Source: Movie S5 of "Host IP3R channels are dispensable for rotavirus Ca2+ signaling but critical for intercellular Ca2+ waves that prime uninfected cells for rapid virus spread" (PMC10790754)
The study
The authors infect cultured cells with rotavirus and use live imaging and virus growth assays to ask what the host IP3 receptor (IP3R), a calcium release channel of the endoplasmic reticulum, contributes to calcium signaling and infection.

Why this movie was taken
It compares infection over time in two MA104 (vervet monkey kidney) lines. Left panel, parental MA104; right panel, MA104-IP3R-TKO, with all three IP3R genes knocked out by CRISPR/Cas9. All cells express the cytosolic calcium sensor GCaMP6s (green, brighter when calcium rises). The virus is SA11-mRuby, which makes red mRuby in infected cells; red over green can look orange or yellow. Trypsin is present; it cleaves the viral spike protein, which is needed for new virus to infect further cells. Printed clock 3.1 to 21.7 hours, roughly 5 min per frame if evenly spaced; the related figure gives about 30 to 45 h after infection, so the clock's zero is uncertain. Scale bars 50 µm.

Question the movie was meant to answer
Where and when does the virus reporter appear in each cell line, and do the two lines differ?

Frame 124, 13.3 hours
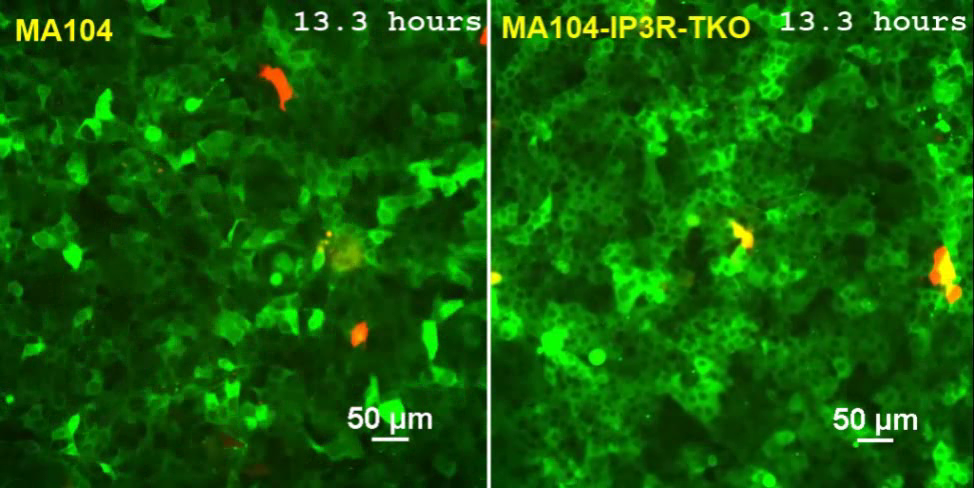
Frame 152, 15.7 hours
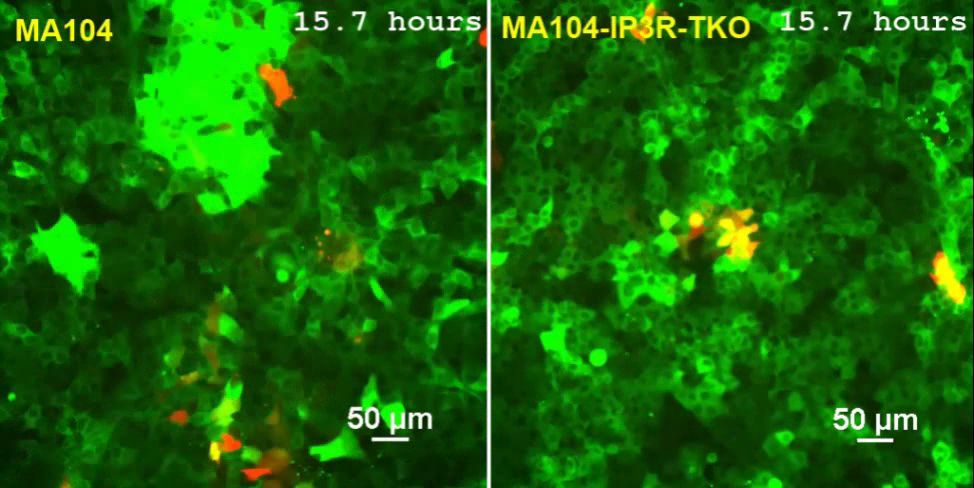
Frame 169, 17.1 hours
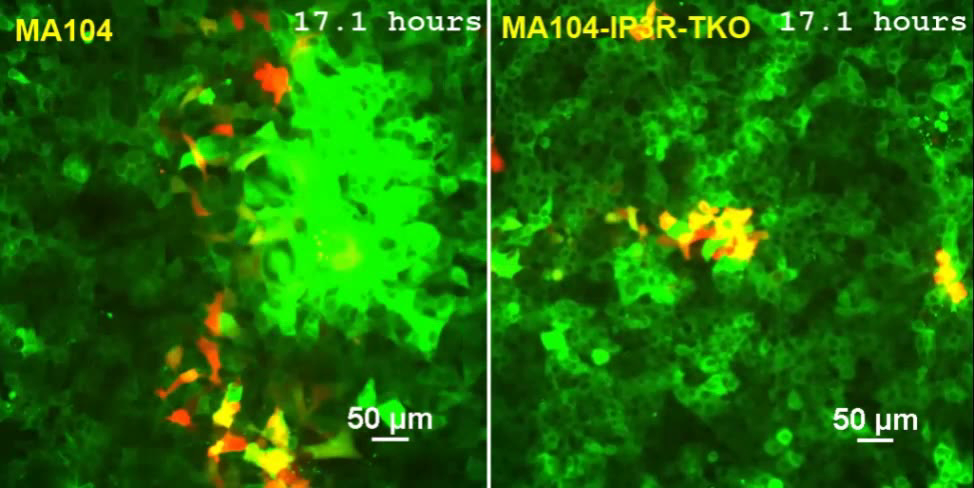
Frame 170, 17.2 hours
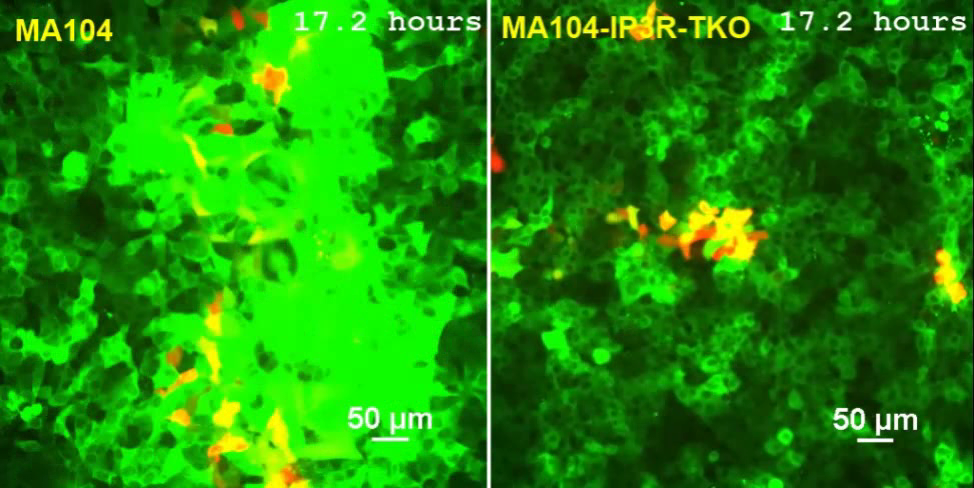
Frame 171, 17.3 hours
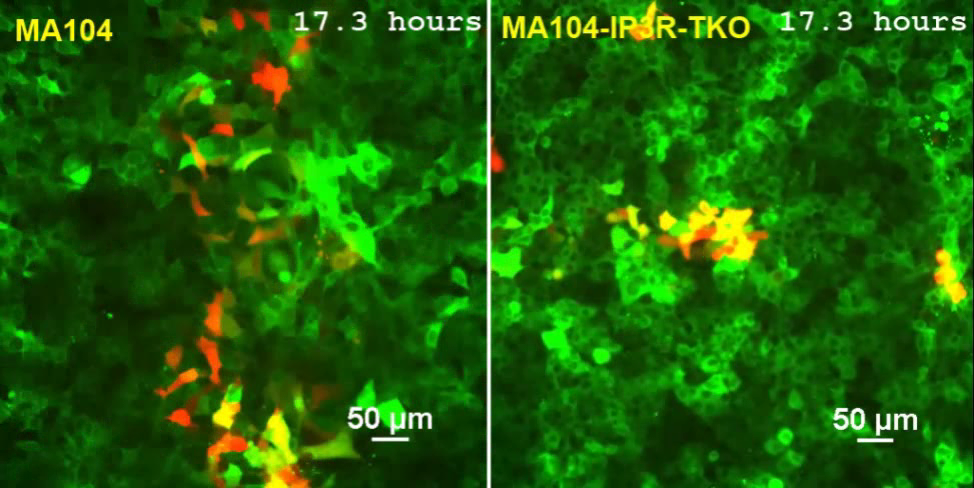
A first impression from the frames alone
Small calcium flares appear where mRuby emerges hours later, then grow into large waves. Seen: a short chain of adjoining cells lights up at 12.6 h, and compact patches about 100 µm across at 14.7 and 15.2 h, in an area with little or no mRuby. Waves of several hundred µm then cover the same territory at 15.7 to 16.3 h, and mRuby emerges in cells there by 16.8 to 17.1 h. The first source also went from one bright cell to patches of 125, 220 and 300 µm over about 1.5 h. Inference: newly infected cells may become signal sources before the reporter matures, and the recruited area may grow with infection age as NSP4 and ADP release rise. Many waves assigned to the upper source could then come from hidden infected cells. Chance overlap is possible because this flank was signalled to often.

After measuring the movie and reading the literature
Calcium flares start with first faint virus reporter
Small calcium flares do appear where more infected cells later glow red, but red reporter was already faintly present near all eight flares and waves counted there from 14.4 to 15.8 hours, a large wave came first, and steady growth of the flares is not shown.

Rotavirus-infected cells release ADP, which sends calcium waves through neighbours. The first reader proposed that newly infected cells flare before their reporter shows, and that their waves grow with age. Neither part could be tested directly: frames are about 5 min apart, so no wave's starting cell was seen.

The flares are real. Patches of about 82 and 99 µm light the flank at 14.7 and 15.2 h, and waves of 220-360 µm follow from 15.7 h. Two parts of the description fail. Faint red cells are already there by 14.5 h, and pre-wave red was raised near the centre of 8 of 8 flank events from 14.4 to 15.8 h. Nor is the order small then large: a 277 µm wave was centred on the flank at 14.4 h, before either patch. The 12.6 h chain does precede clear red, but 4.7% of comparable box-frames are as active, and the same arc responds to the upper cell's wave at 12.9 h.

Are new infected cells the sources? Probably, but the spatial evidence is marginal. Over the panel, 28 of 30 events had raised red near the centre against 23.3 expected from random points in the infected band (p=0.018); the flank alone gives 8 of 8 against 5.5 (p=0.04), rank tests in the flank p=0.05-0.07, and a stricter threshold p=0.09. Events are not independent.

Timing elsewhere agrees roughly. In Movie S1 three sources began waves when red stood at +4 to +12, on the way to +178 or more; in two, red was detected first, in one the wave came 11 frames earlier. The one S4 cell was already faintly red. Bright red followed in S1 by 2-3 h. A lead under about 1 h stays open, since red was sampled every 10 min.

Growth with age is not established. The flank trend (rho 0.58, p=0.024) mixes sources; the first source gives p=0.24 and the upper cell p=0.42. In S1 one of three sources grows early, and it sits on the frame edge.

The knockout panel gave 1 event against 302 in the parental panel, which fits the known IP3R-dependent waves. The source paper says waves start from infected cells after intracellular signals, and a 2019 paper says calcium onset corresponded to mRuby detection. What survives is that known timing, seen here in one spreading focus; hours of lead and age-dependent growth are unsupported.

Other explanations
(1) Upper red cell drives most flank events, about 20%. For: its waves crossed the flank at f86, f95, f119; f136 may lead into f137; flank centres are only marginally closer to red than random band points. Against: f140, f146 and f147 are isolated patches separate from it.
(2) The f115 chain is ordinary blinking or a weak ADP response, about 75% for that chain. For; the mock S1 panel also shows 9 patches in 575 frames. Against: flank reporter starts to rise near then.
(3) Signalling hours before any reporter, about 10%. For: f115; in one S1 source the first wave came 11 frames before red detection. Against: 8 of 8 flank events and the other S1 and S4 sources. A lead below about 1 h cannot be excluded.
(4) Wave size grows with infection age, about 20%. For: flank rho 0.58, p=0.024, n=15; S1 left source rho 0.50, p=0.002 over 2 h, but it sits on the frame edge. Against: first source p=0.24; upper cell p=0.42; S1 upper-right rho -0.13, bottom-left rho 0.28 with p=0.12; over the whole movie no S1 source trend is significant. Snapshots catch waves at random phases, and neighbouring waves merge as sources multiply.
(5) Green bleed into red: median red is 8 to 12 over the green range and pre-wave red used unlit frames; unlikely for +30, less secure for +12 to +17.

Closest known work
Nearest: PMC6658527 (opened), SA11-mRuby in MA104 cells: 'onset of the Ca2+ signaling corresponded to the detection of mRuby'. Same: cell type, reporter timing. Differs: direct infection, single-cell signals rather than waves in a spreading focus. Left as new: only that second-round cells appear to follow the same timing.
PMC10790754 (opened): waves start from infected cells after intracellular signals.
PMC11740935 (opened): wave number and latency depend on NSP4; no per-source size against age in the passages read.
PMC7957961 tried, not in the open collection. PMC7891116 abstract only.

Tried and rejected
Signalling hours before reporter for the compact patches: rejected. Steady growth: not reproducible. Duplicate frames: none. Generic flicker as the cause of large waves: the knockout panel gave 1 event against 302 in the parental panel with the same detector, though its resting green is higher. An S1 right-hand source never showed red; its waves are cut by the frame edge and its cell may lie outside, so it counts neither way.

